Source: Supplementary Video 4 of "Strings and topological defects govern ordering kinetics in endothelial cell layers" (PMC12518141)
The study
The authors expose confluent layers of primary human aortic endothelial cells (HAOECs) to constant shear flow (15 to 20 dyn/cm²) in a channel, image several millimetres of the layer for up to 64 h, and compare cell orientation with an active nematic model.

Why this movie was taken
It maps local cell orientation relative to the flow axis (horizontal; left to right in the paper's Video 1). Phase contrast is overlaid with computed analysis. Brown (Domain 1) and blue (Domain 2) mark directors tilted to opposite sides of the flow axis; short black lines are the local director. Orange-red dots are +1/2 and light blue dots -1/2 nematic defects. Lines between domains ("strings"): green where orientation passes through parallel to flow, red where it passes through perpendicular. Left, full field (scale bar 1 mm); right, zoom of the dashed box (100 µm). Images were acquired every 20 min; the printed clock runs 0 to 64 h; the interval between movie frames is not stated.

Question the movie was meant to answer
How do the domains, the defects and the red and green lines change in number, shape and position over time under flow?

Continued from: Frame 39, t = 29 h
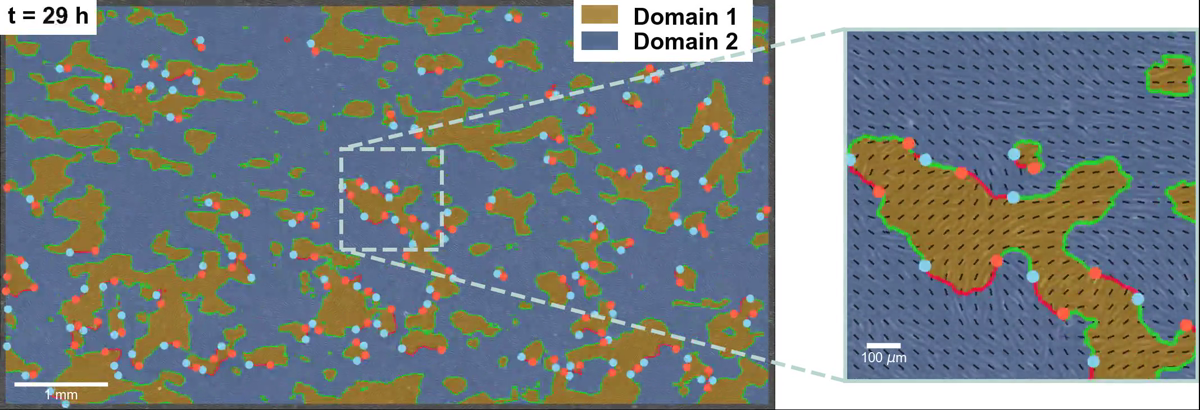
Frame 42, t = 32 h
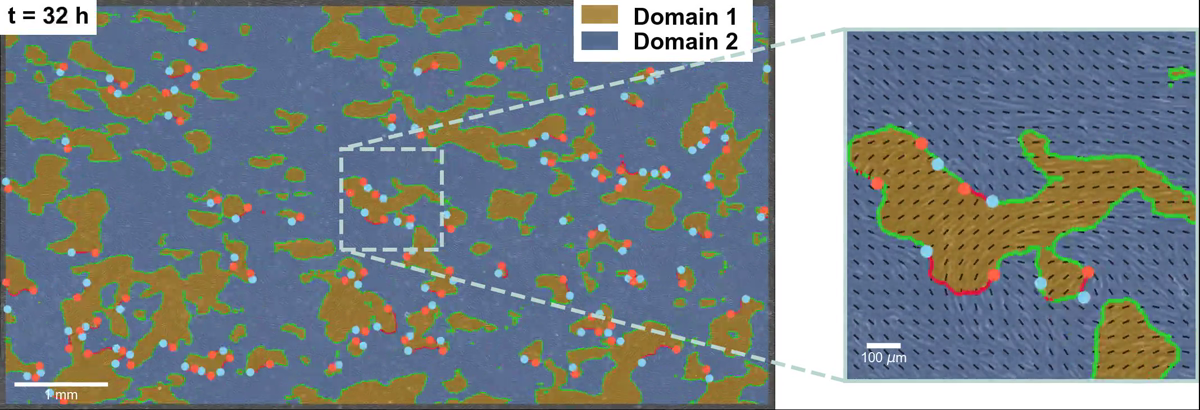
The cells continue net clearing, with moderately fewer defects than at 29 h. Downstream (if flow runs left to right), a six-defect cluster on a ring-shaped Domain 1 patch falls to one pair between 31 and 32 h. Nucleation continues: a small parallel-bounded islet nearby gains one pair by 31 h and two by 32 h.

In the close-up, Domain 1's downstream arm, broken at 28 h, reconnects by 31 h, another reversible change. The upper islet joins it by 30 h and its pair is gone by 31 h, probably by annihilation.

At the lower neck, opposite defects face each other about 100 µm apart at 31 h. By 32 h Domain 2 cells run through, and the detached lower patch has only parallel boundary. The facing pair probably annihilated as the neck cells turned. On the upper edge, a perpendicular string shortens from roughly 175 to 100 µm as its pair closes, whereas the string beneath Domain 1 persists.

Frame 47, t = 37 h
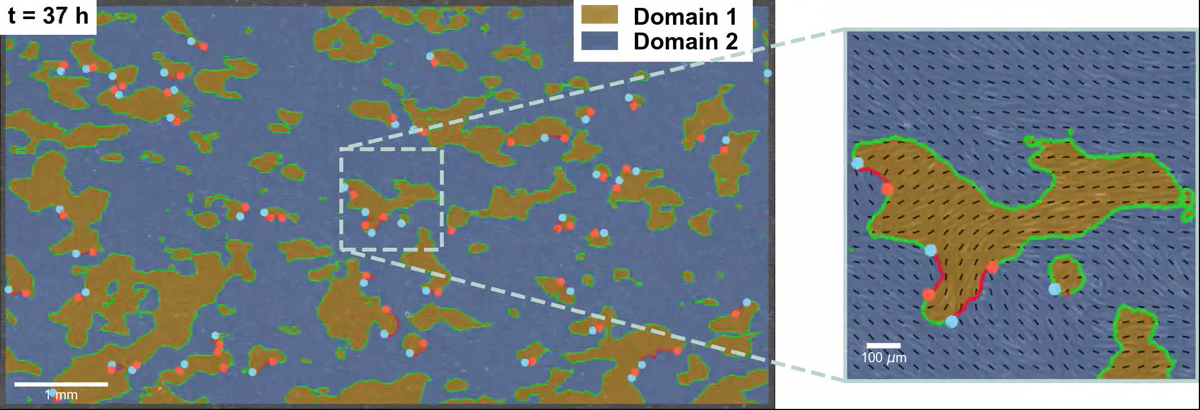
The cells accelerate their net clearing: the sheet loses perhaps nearly half its defects between 32 and 37 h, most strikingly in its lower third, where crowded groups dwindle to scattered pairs. Domain boundaries remain plentiful, mostly parallel, so cells remove steep conflicts while both tilts persist near the flow axis.

In the close-up, Domain 1's upper edge flickers between one and two pairs, then loses them by 35 h, leaving only parallel crossing. These pairs probably annihilated as the steep cells rotated. Below, the lobe first narrows and extends as its perpendicular string lengthens from roughly 300 to 400 µm, until a new pair opens at its tip by 36 h. The cells between that pair now cross over parallel to flow across a gap of about 100 µm, again turning pair creation into a route out of steep alignment. The small patch nearby reconnects by 34 h, then detaches again with little perpendicular boundary left. The left-edge pair persists.

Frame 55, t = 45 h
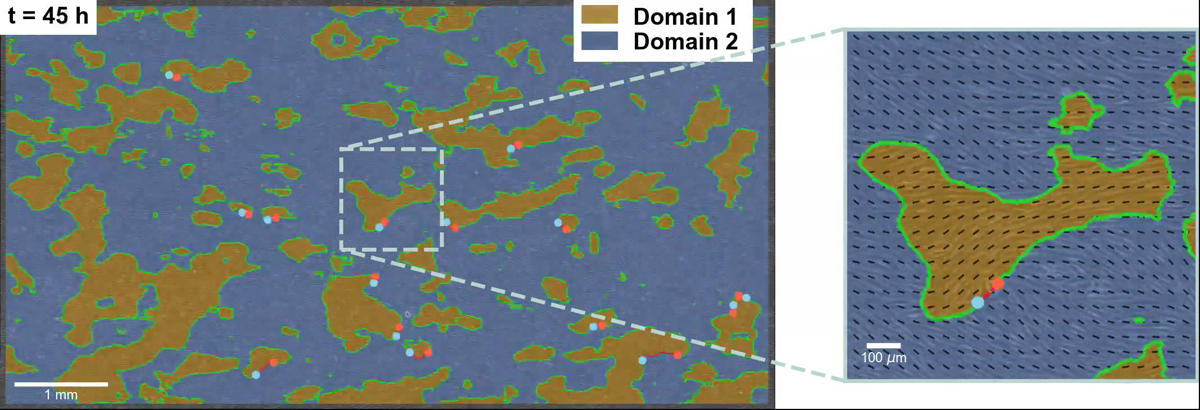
The cells keep clearing their steep conflicts at about the same proportional pace: some two-thirds of the defects present at 37 h are gone by 45 h, roughly 95 falling to 30. Losses span the sheet, including the crowded upper upstream area (if flow runs left to right). Both tilts remain, separated almost entirely by parallel crossings, and Domain 1's share of the layer does not change, so the layer sheds defects without choosing one tilt.

In the close-up, the left-edge pair draws slightly closer by 40 h and is gone by 42 h. On the lobe's downstream flank, the perpendicular string shortens from roughly 200 to 115 µm by 42 h as its opposite defects approach; the upstream-flank string hardly shortens, yet both are gone by 44 h. Annihilation at each string's ends probably completed the escape opened at the tip. Directors inside the lobe are now less steep, consistent with rotation toward flow.

By 45 h a new pair with an approximately 80 µm perpendicular string interrupts the downstream flank, so nucleation continues, and a longer string persists near the lower downstream edge.

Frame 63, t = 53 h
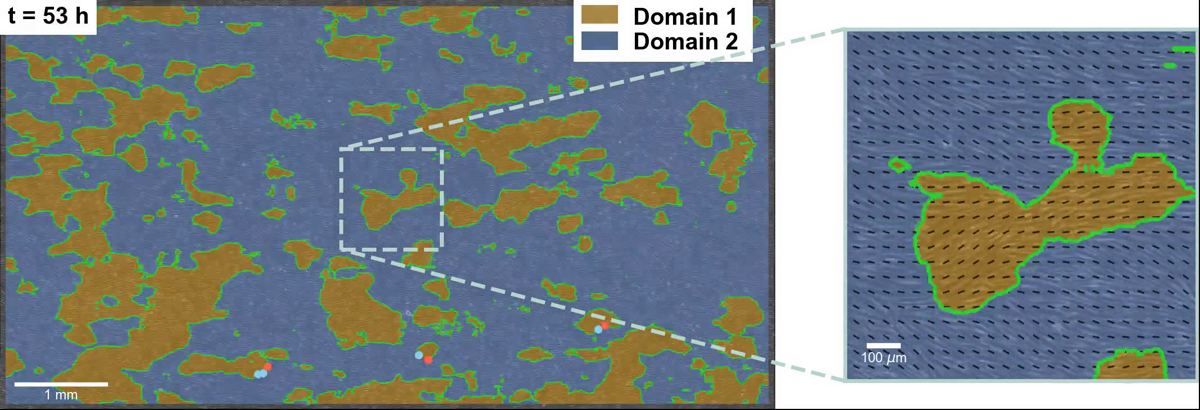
The cells have now cleared most of their remaining steep conflicts: about fifteen pairs at 45 h fall to three by 53 h, all in the lower third. Near the lower downstream edge (if flow runs left to right), the longest perpendicular string shows how. Its ends approach from roughly 400 µm at 45 h to under 100 µm by 49 h, are still side by side at 50 h and are gone by 51 h, probably by annihilation as the steep cells between them turned toward the flow axis.

Nucleation has become rare and brief. In the close-up, the lobe's new pair is gone by 46 h, and another on its upstream flank at 49 h disappears by 50 h. With neighbours already near the flow axis, local stresses probably can no longer hold cells steep for long.

Parallel boundaries stay mobile without defects: the upper islet joins the arm, separates and rejoins, while the upstream horn recedes. Both tilts persist, so these low-cost boundaries do not disappear with the defects.

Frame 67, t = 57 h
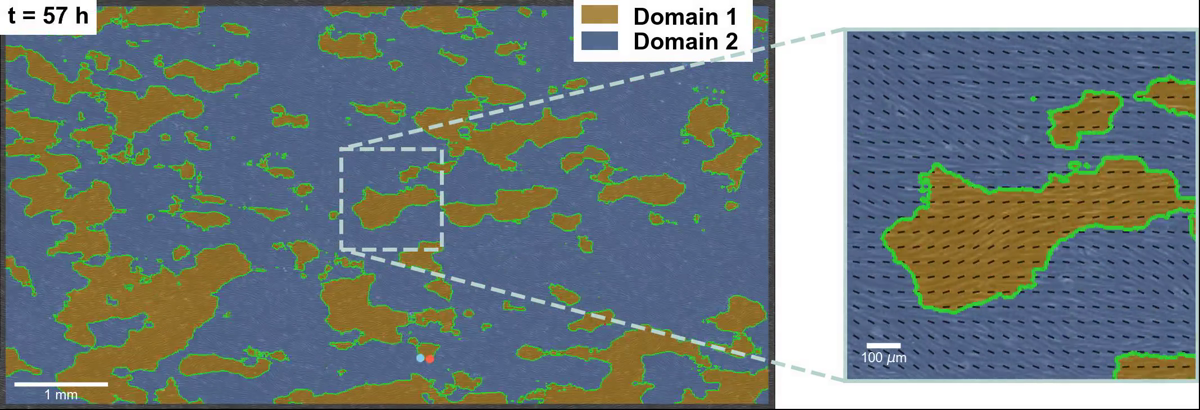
The cells have almost finished removing their steep conflicts: the three defect groups left at 53 h fall to one pair. The downstream group (if flow runs left to right) is gone by 54 h and the upstream group by 55 h, probably by annihilation as the last few steep cells turned. No new pair lasts long enough to be seen. The surviving +1/2 and −1/2 stay about 100 µm apart in nearly the same place throughout, so something local, perhaps a few cells held steep by their neighbours or a flaw in the layer, may be pinning them.

Both tilts persist, and their parallel boundaries keep moving without defects. In the close-up, the upper islet detaches by 54 h, bridges to both the arm and a newly grown Domain 1 patch by 55 h, then stands alone again by 57 h. Directors there lie within a few degrees of the flow axis, so tiny rotations suffice to switch tilt. These changes probably reflect fluctuations about flow alignment more than renewed disorder.

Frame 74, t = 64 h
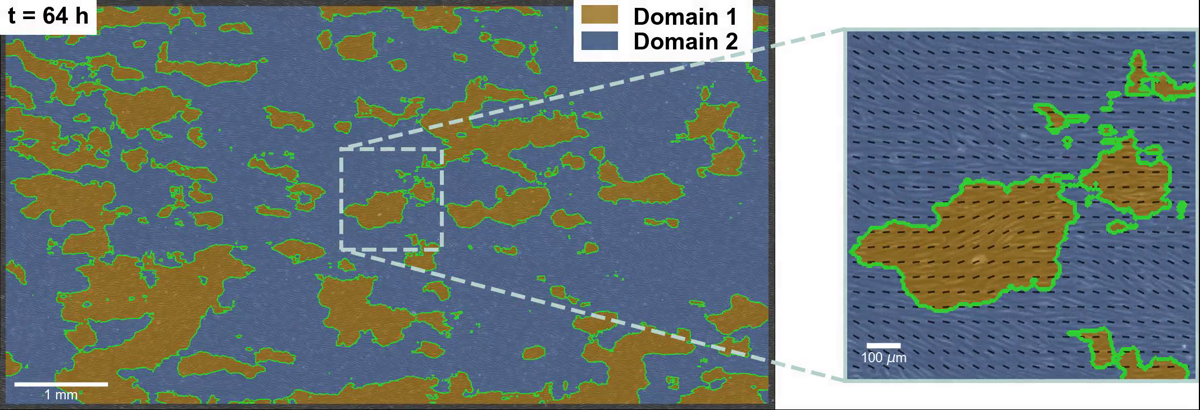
The cells complete their escape from steep alignment, though the last site hesitates. The remaining +1/2 and −1/2 pair draws together to about 80 µm at 58 h and is gone at 59 and 60 h, probably by annihilation. A pair stands at the same place again at 61 h, then is gone from 62 h on. Either the local steepness survived the first loss and briefly nucleated a new pair, or the cells there hover around the threshold at which a defect is marked. Whatever holds cells steep there was thus slow to relax. By 64 h no marked defect or perpendicular string remains in the field, suggesting that local cell stresses now rarely overcome shear and neighbour alignment.

The sheet has not become uniform or static. Domain 1 persists as many patches within Domain 2, all bounded by parallel crossings, and many cells still tilt noticeably from the flow axis. In the close-up, the upper islet joins the arm by 58 h and the bridge broadens by 62 h. The arm then breaks from the lobe, leaving a separate patch by 64 h. Directors at the break lie nearly along the flow, so small rotations probably suffice. Shear thus seems to eliminate perpendicular crossings while tolerating parallel ones.

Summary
Aortic endothelial cells align with shear and with their neighbours, while crawling and contractility probably disturb that order. Flow permits two opposite tilts, so neighbouring regions must reconcile their choices. At 0 h the sheet was a fine patchwork of both tilts in nearly equal shares, with about 670 ±1/2 defects. By 10 h only about 140 remained, probably because opposite defects annihilated as the steep cells between them turned.

The layer then partly reversed. Defects rose from about 10 h, reaching about 265 at 23–25 h, and some cells kept crossing over steeply along long perpendicular strings. From 24 h, new pairs opened gaps in one such string where cells crossed over along the flow. Net clearing resumed by 29 h (about 215) and sped up after 32 h. The last pair vanished at 59 h, reappeared at 61 h and was gone from 62 h. Both tilts remained at 64 h, so cells removed steep conflicts without agreeing on one tilt, and many still lay off the flow axis.

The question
The movie answers clearly for defects and strings, and partly for domains. Defects fall from about 670 (0 h) to 140 (10 h), nearly double by 23–25 h, especially in the lower third, then fall to about 180 (32 h), 30 (45 h) and none (64 h). Red strings usually join opposite defects; some lengthen mid-movie (20, 32 h), then shorten, break or disappear. Green strings persist, shifting and reconnecting, and bound every remaining domain at 64 h. Domain 1's share falls from about half to a quarter by 11–14 h and then hardly changes, so tilt share settles long before the defects clear. The patchwork becomes separate Domain 1 patches within a Domain 2 background, with small fragments still present. The mechanism remains inferred: there is no no-flow control, and hourly views can miss individual annihilations.

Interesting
First, Domain 2 becomes dominant, although symmetric shear should not favour either tilt; in the study's simulation (Supplementary Video 5) the two domains keep nearly equal shares. In the companion orientation map (Supplementary Video 2), the average tilt toward Domain 2's side grows to about 17° near 30 h, then eases to about 9°, so a fixed channel misalignment cannot explain all of it. Cell handedness or chance remain possible (low confidence). Replicate channels with bead-traced streamlines would test alignment; activating protein kinase C, which reverses the alignment handedness of umbilical-vein endothelial cells [PMC10881055], would test handedness.

Second, clearing reverses before resuming. The pattern is firm: defects nearly double while the share of the layer tilted more than 45° from flow rises from about 6% to 15%, then vanishes. Cell division, changing density or a delayed drop in contractility could contribute, but the simulation, run at one stated activity and field strength, also shows defects fall, rise and fall again. Active stress acting on newly aligned cells may therefore be enough (moderate confidence). Traction maps, nuclear tracking and mild myosin inhibition at 10–20 h would test this.

Third, steep alignment in the close-up's Domain 1 lobe lasts about a day, and newly created pairs help break its perpendicular string. Local stress may hold cells against shear until pair creation offers a way out (moderate confidence in the route, low in the cause). Stress mapping, local laser relaxation and stepped shear could test whether stress holds cells there and shear drives the pairs apart.

